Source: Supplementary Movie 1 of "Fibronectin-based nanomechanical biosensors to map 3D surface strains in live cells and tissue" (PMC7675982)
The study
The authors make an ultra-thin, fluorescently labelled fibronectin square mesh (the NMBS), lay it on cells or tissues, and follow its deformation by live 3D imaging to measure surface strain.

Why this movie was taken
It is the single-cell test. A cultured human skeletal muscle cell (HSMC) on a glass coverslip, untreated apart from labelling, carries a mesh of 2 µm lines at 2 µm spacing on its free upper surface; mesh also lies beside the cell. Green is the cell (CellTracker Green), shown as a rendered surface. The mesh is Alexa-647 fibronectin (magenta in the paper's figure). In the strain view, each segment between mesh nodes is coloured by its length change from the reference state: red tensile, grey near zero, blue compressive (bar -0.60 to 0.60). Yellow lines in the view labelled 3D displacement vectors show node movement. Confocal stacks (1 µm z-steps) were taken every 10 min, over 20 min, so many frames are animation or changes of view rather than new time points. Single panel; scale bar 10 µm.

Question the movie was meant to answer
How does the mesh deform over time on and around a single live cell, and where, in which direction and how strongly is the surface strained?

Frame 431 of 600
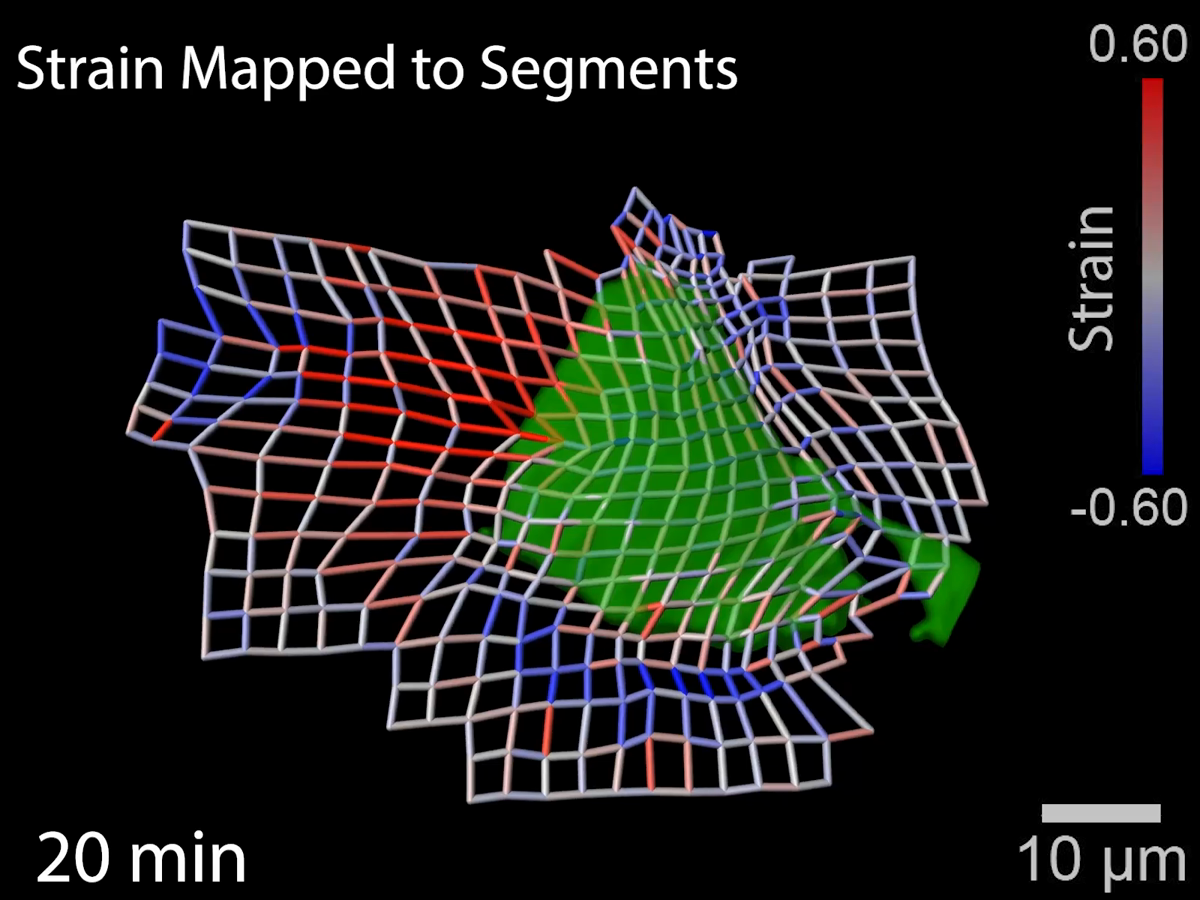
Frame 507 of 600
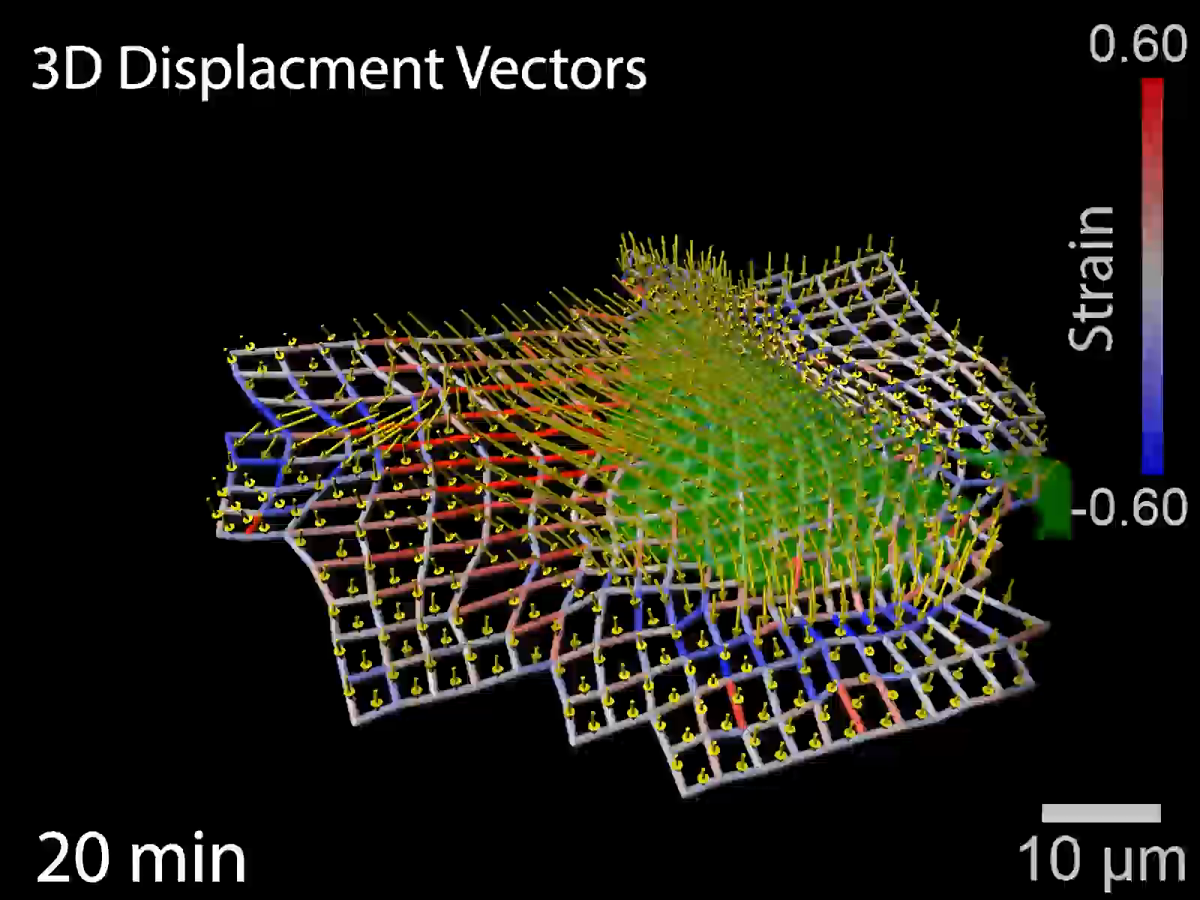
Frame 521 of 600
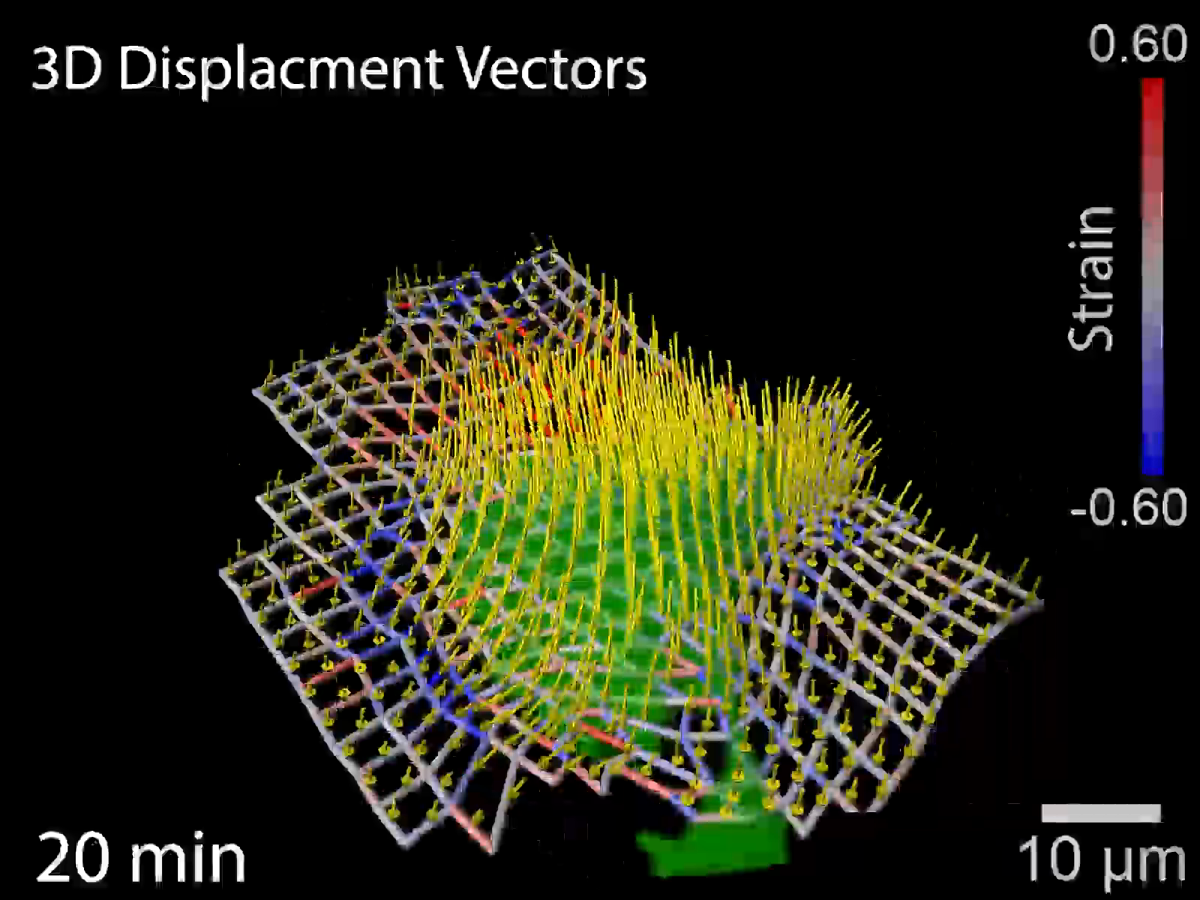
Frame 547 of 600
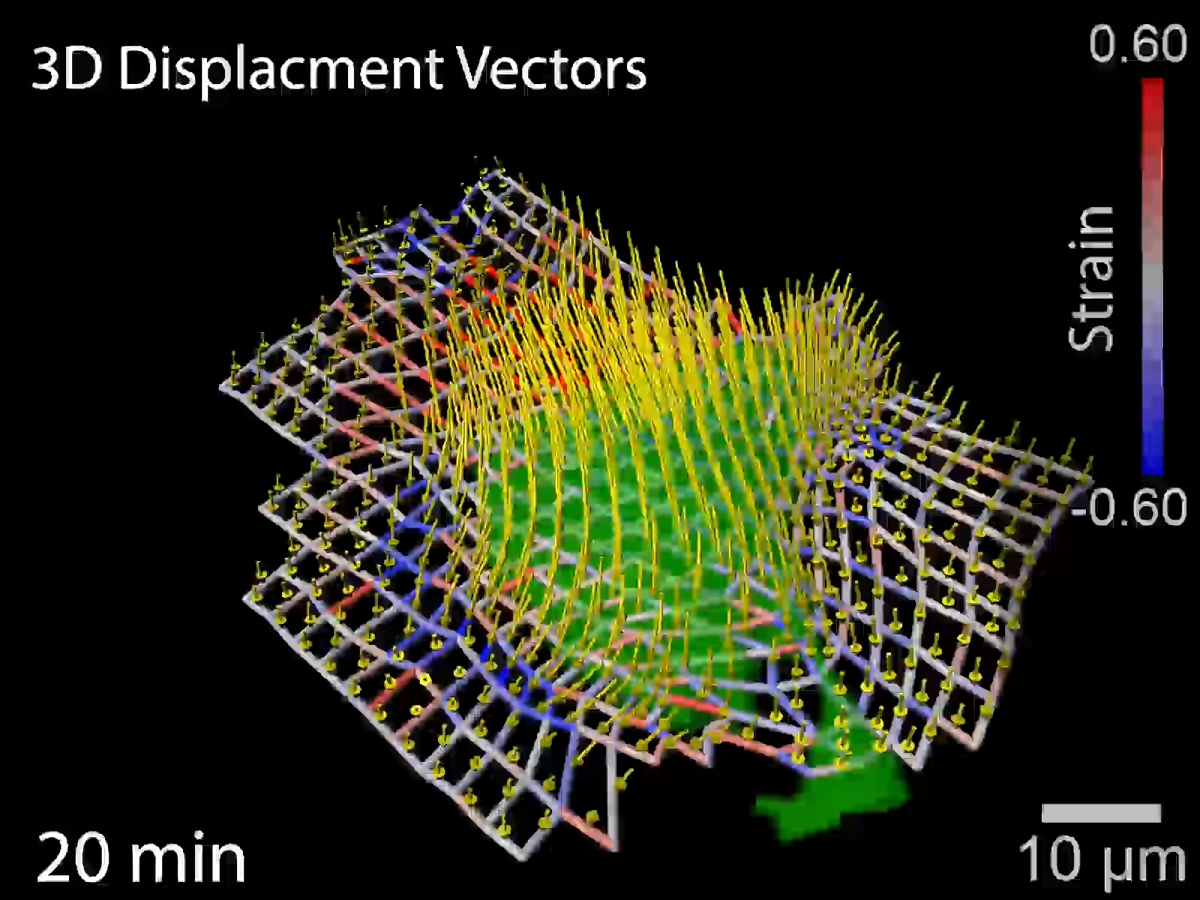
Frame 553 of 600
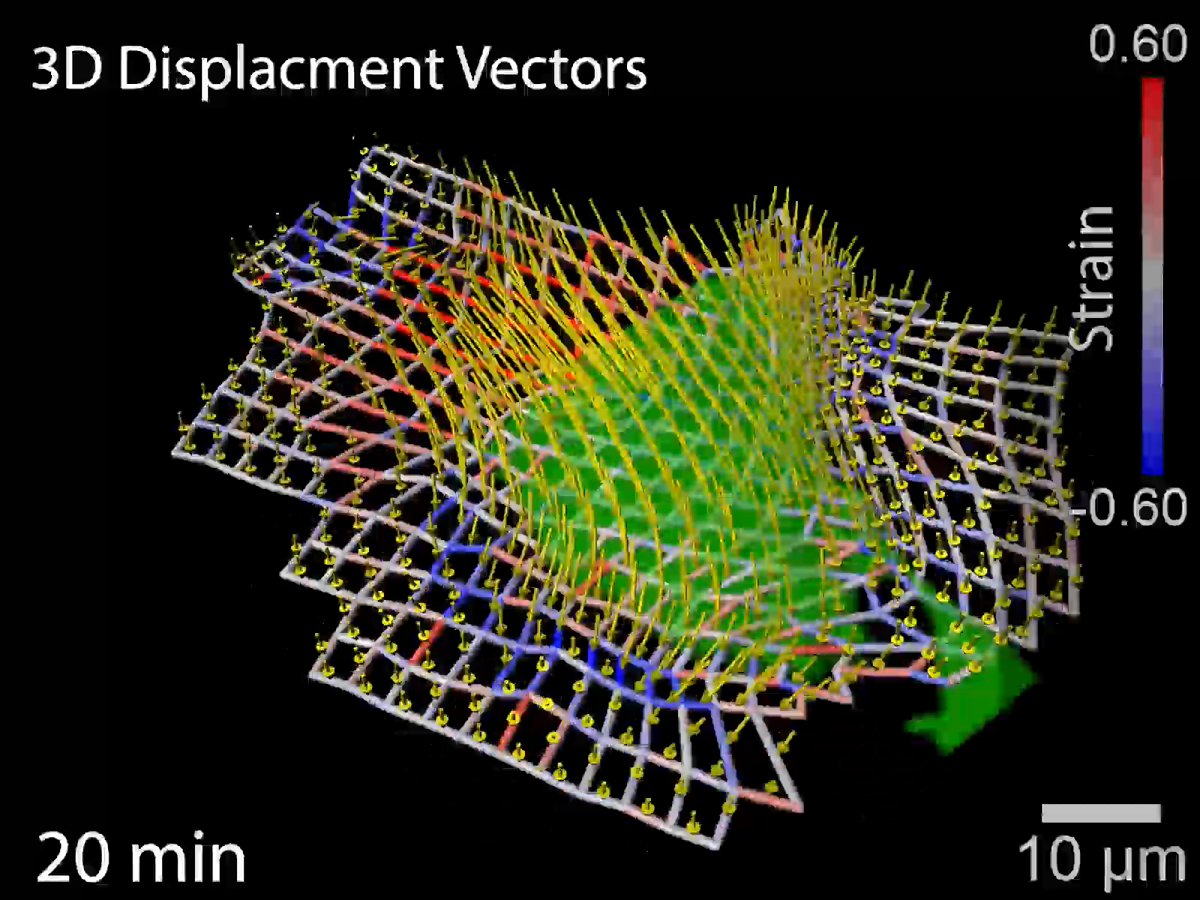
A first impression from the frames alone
Matrix moves outward, opposite to the retreating cell, and its compression deepens after the arm has already gone. Seen: vectors beyond the tip point away from the cell in a localised bundle, by up to about 5 µm. Compression is present at 10 min, when the arm is already withdrawn, and looks stronger and more extensive at 20 min. Inference: outward motion fits release of stored tension. A freely elastic sheet would normally recoil within seconds, so later deepening suggests slow recovery through sticking to glass, viscoelastic fibronectin, or later release of remaining fibres invisible to the cytoplasmic dye.

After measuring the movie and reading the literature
Stretched protein mesh springs back when cell retracts
In one muscle cell, when a thin arm withdrew, the protein mesh stretched around its tip moved outward by about 3 µm on average within the first 10 minutes and shortened toward its normal spacing, so its apparent compression looks mostly like lost stretch.

This rests on one cell and three time points. Node matching at 20 min could not be verified: my overlay on the raw mesh failed its control. Release of tension was not tested by cutting or drug.

At the start a thin arm of the muscle cell reaches left over the mesh, and long mesh segments fan in toward its tip. By 10 min the arm has withdrawn and nodes gathered at its tip have moved left, away from the cell. The authors' own arrows show this bundle.

I digitised the drawn nodes on either side of the two time-point cuts and subtracted far-field motion. In the first 10 min 8 of 8 tip nodes moved outward, by 1.8-4.3 µm, mean 3.1 µm; far-field residual was about 0.3 µm. In the second 10 min the mean was between -0.4 and +0.3 µm, depending on the reference. Five of eight had stopped or reversed; three may have gone another 0.7-1.1 µm, but had already made at least 73% of their movement. The first reader's refuting test is thus mostly, not wholly, met.

The blue does deepen, from -0.30 to -0.37 in nine picked segments, though about -0.03 is shared by the far field. Without selecting on the outcome, 16 of 25 digitised segments shorten further, 4 stay and 5 lengthen. Continued recoil is not the main reading, because 10 of 10 rim nodes moved toward the cell in this interval. Why they did is unknown; a small scale or focus change may contribute.

Strain is measured against the 0 min mesh, which was already deformed. All nine blue segments were then longer than the far-field upper quartile. They averaged 5.4 µm and ended at 3.4 µm, against a far-field median of 3.1 µm. So the colour mostly marks lost stretch. Exceptions stand: three of 17 shortened segments ended below the far-field range, and three stayed above 4 µm. Perspective was not corrected.

The best account is ordinary: the arm held the mesh stretched, let go, and the mesh sprang back within the first interval. Ten-minute sampling cannot separate seconds from minutes. Wrong matching in the crowded tip, which was edited by hand, remains possible.

The paper plots the patch and arrows in Fig. 3c,d, but the text passages read discuss only trailing-edge tension and leading-edge compression, and Supplementary Fig. 4n leaves the patch out. Stretch, rear release and recoil are known in fibrous matrices (PMC6414652).

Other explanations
1. Slow viscoelastic or stick-slip recovery, or late release of unseen fibres (first reader), about 12% as main cause. For: 3 of 8 nodes move outward another 0.7-1.1 µm; 16 of 25 segments shorten further; some stay over-long. Against: mean outward motion in 10-20 min is -0.4 to +0.3 µm and 10 of 10 rim nodes move inward. Cause untested.
2. Wrong node matching at the tip, about 10%. For: raw mesh is crowded and partly unresolved there at 0 min, a slit borders C1/D0, and nodes were edited manually. Against: authors' 0 min nodes lie on mesh by eye, 8 of 8 tip nodes move outward. My 20 min overlay test failed its control and decides nothing.
3. Drift or camera change: excluded for the 0-10 min motion (0.3 µm residual against 3.1 µm). Not excluded for part of the 10-20 min change, since the far field shrinks by 1.8% in the similarity fit.
4. Mesh squeezed below rest length: disfavoured as the main account, about 3%, but possible locally (3 of 17 segments).

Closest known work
PMC6414652 (passages opened), nearest: mesenchymal cells recruit and stretch fibres of a synthetic 3D matrix; apparent failure of trailing adhesions gives sudden matrix recoil and forward movement of the cell. Same: stretch, rear release, recoil. Differs: suspended aligned synthetic fibres and fast translocation, versus an ultra-thin fibronectin mesh over a cell on glass. Left as new: only the same kind of event in this mesh, with node-level lengths, in one cell. PMC12055646 (passages opened): cell-derived fibronectin fibrils are viscoelastic, tested by tweezers with 10 s holds; bears on material, not retraction. PMC7675982 (source, opened). Searches 23, 25, 33, 34, 35 and 39 gave no closer title or opening.

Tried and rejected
Mapped digitised nodes by homography from the 3D view to the raw-mesh view (fit residual median 1.9 px at 0 min) to check node matching at 20 min; the shift scoring failed on its control regions and was discarded. Reading the deepening as mainly continued outward recoil was rejected after splitting motion by interval with three drift references. The 14-of-17 count was demoted because of its selection. Movies 2 and 3 were opened for repetition but use a 100 µm mesh on monolayers.

